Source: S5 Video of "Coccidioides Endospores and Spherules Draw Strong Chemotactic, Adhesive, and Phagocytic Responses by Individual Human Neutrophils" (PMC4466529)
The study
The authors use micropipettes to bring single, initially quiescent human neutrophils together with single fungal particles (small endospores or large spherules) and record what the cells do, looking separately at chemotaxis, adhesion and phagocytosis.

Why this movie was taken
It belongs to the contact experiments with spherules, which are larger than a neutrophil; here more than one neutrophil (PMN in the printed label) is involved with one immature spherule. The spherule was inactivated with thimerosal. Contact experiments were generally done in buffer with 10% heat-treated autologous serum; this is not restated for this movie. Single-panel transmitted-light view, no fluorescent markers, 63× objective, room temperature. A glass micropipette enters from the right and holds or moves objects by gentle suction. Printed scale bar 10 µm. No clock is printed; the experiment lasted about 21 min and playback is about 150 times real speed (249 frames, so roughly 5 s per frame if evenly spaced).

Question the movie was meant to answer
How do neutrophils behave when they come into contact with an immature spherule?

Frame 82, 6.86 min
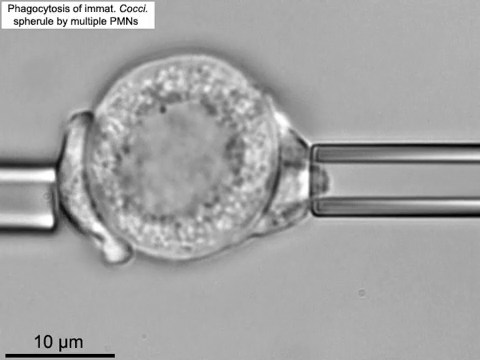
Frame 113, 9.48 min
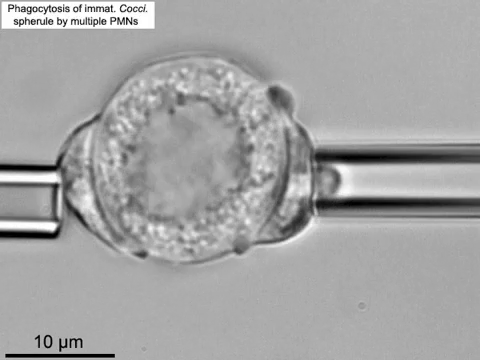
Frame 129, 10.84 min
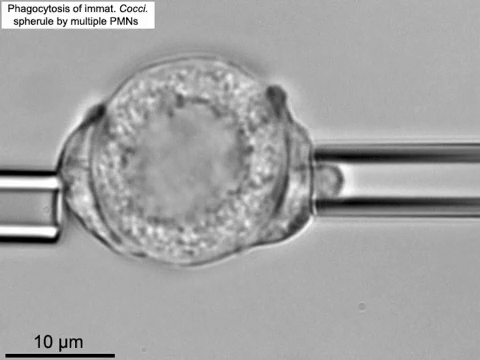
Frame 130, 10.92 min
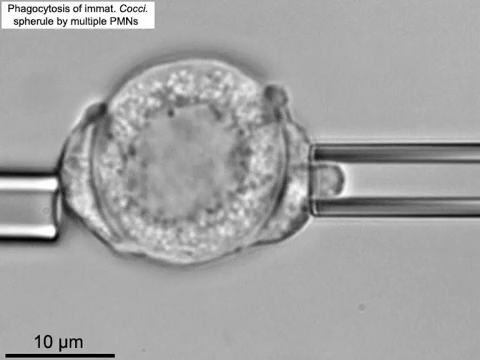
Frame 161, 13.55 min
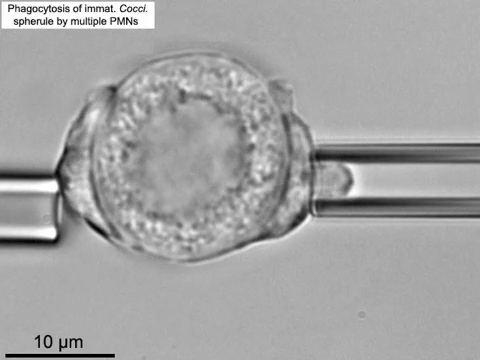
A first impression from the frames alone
Engulfment stalls while both rims still make loose folds, which argues against membrane exhaustion as the only limit. Seen: most spreading is over by about 6.9 min, yet knobs, flaps, lips and a fringe keep appearing at the rims, and a new bulge grows at 21.00 min. The second cell does not advance after its pipette lets go. Slack membrane at the stalled edge is hard to reconcile with a cell that has used up its surface. Background knowledge: neutrophils can expand to roughly twice their apparent area or more, and the cups here are estimated to be near twice. Inference: adhesion of the rim to the wall, local ligand density or weak signalling may limit progress. Local folds could still coexist with high global tension.

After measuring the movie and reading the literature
Cell edges stay restless while engulfment slows
Two white blood cells wrapping one large fungal particle slow down while folds still move at their edges, but measured on the turning particle both upper edges crept on until about 12 minutes, and after that only one of the two cells clearly kept folding, so the movie cannot say what finally stops them.

What would settle the question, namely membrane area, tension and ligand density in these two cells, cannot be measured from this movie. The cause of the halt is therefore untested.

A neutrophil meeting a fungal spherule wider than itself spreads over it as a cup and cannot close. The first reader saw both cups stop at about 6.9 min while their edges kept folding, and took this as a sign that membrane had not run out.

The folds are real in 2 of 2 cells. Cell 1's upper rim carries a knob or flap that changes shape from frame 113 to 196 and bulges again at frames 248-249; cell 2 shows a lower knob and later an upper lip. Flaps also appear in 3 of 3 other spherule movies, by eye.

The stall is later than stated. The spherule turns in the image. In its own frame, 2 of 4 rims advanced lastingly after 6.9 min: cell 1's upper rim by about 1.7 um, and cell 2's upper rim by 2-2.5 um between about 9 and 12.6 min. A third gained and then lost ground, and the fourth stayed still. After 12.6 min no rim gains beyond reading error.

That correction cuts both ways. Later advance shows that membrane was probably not exhausted at 6.9 min. But after the true halt clear folds remain in only 1 of 2 cells: cell 2 tapers smoothly, and after release it does not advance and its body rounds up. A rough estimate puts both cells near 2.1-2.5 times resting area at the end. It is probably low, and it approaches the 2.56-fold wrinkle reserve and, less closely, the source's 300% plateau.

In sister experiments in the source paper, area creeps to its plateau while cortical tension peaks and then falls. Late flattening is thus not a state of ever-rising tension, which fits mobile folds, although tension stays above rest. Cell 1's growing tongue in the pipette (about 1.5 to 4.3 um) could fit softening or stronger suction; the pressure is not shown.

The reader's alternative, a limit set by attachment sites, is published for neutrophils on antibody-coated glass, and the link between spare membrane and ruffling is reviewed. Both cells stop at similar arcs, which an area limit predicts equally well.

Verdict: folds confirmed, stall time corrected, mechanism undecided. This is the known flattening phase seen closely. The useful caution is that rims on a turning target must be measured in the target's own frame. Membrane-dye volumes with recorded pipette pressure, and graded coating of same-size targets, are the missing tests.

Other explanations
1. Area or membrane limit as main final brake (about 45%). For: source plateau equals the accepted maximum; tension maximum higher with spherules than endospores; cell 2 smooth after the halt; estimates reach 2.1-2.5x, near the 2.56x wrinkle reserve. Against: cell 1 still folds (1 of 2 cells); estimates below 3x. Local folds can coexist with a global limit.
2. Attachment or ligand-density limit, the first reader's proposal (about 30%). For: in neutrophils on IgG-coated glass, maximum contact area rises with IgG density. Against: no ligand variation here; both cells stop at similar arcs (about 105 deg), which an area limit predicts equally.
3. Signalling or protrusive activity running down (about 15%). For: cell 2 smooths and rounds after release. Against: cell 1 bulges again at the last frames.
4. Illusion from spherule rotation: shown for the early stall of the two upper rims; does not explain the halt after 12.6 min.
5. Suction on cell 1: tongue side wall adds about 25-30 um2 (inference), about 12% of resting area; cannot act on the released cell 2.
6. Focus change making folds: not the main knobs, which stand outside the outline at several focus settings.
7. Unseen out-of-plane spreading: not excluded.

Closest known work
Nearest: PMC4466529 (source, opened): same cells and target; area plateau, higher maximum tension, and a plotted tension relaxation. Left as new: rim folds noted during the slow phase and rim angles in the spherule's frame, in 2 cells.
PMC9455874 (opened, passages): human neutrophils on flat IgG; maximum contact area rises with IgG density and extent is said to be limited by adhesion-site density. This is already the first reader's alternative, on a different target.
PMC6471475 (opened, passages): review; ruffling stops when the membrane reserve is used up and resumes when tension is cut. HL60 cells under extreme stretching.
PMC5575107 (opened, passages): neutrophil wrinkles raise area about 2.56x; our estimates approach this, which weakens any claim of much spare membrane.
PMC3029235, PMC13061334: seen in search results only, not opened.

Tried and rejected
Circle fits to the free wall gave jumping centres because the spherule is not round; replaced by texture registration with rotation. Automatic segmentation of the resting cell failed; replaced by a radial edge fit, 8.4 um. Frame differences marked pipette moves and jumps only. No fold-rate statistic, no second observer, no rim tracking in S3, S4 or S6. An earlier wording that folds in both cells outlast the halt by at least 8 min was dropped: only cell 1 supports it. An earlier wording that cells swallowing endospores become smooth was narrowed to the one clear example.

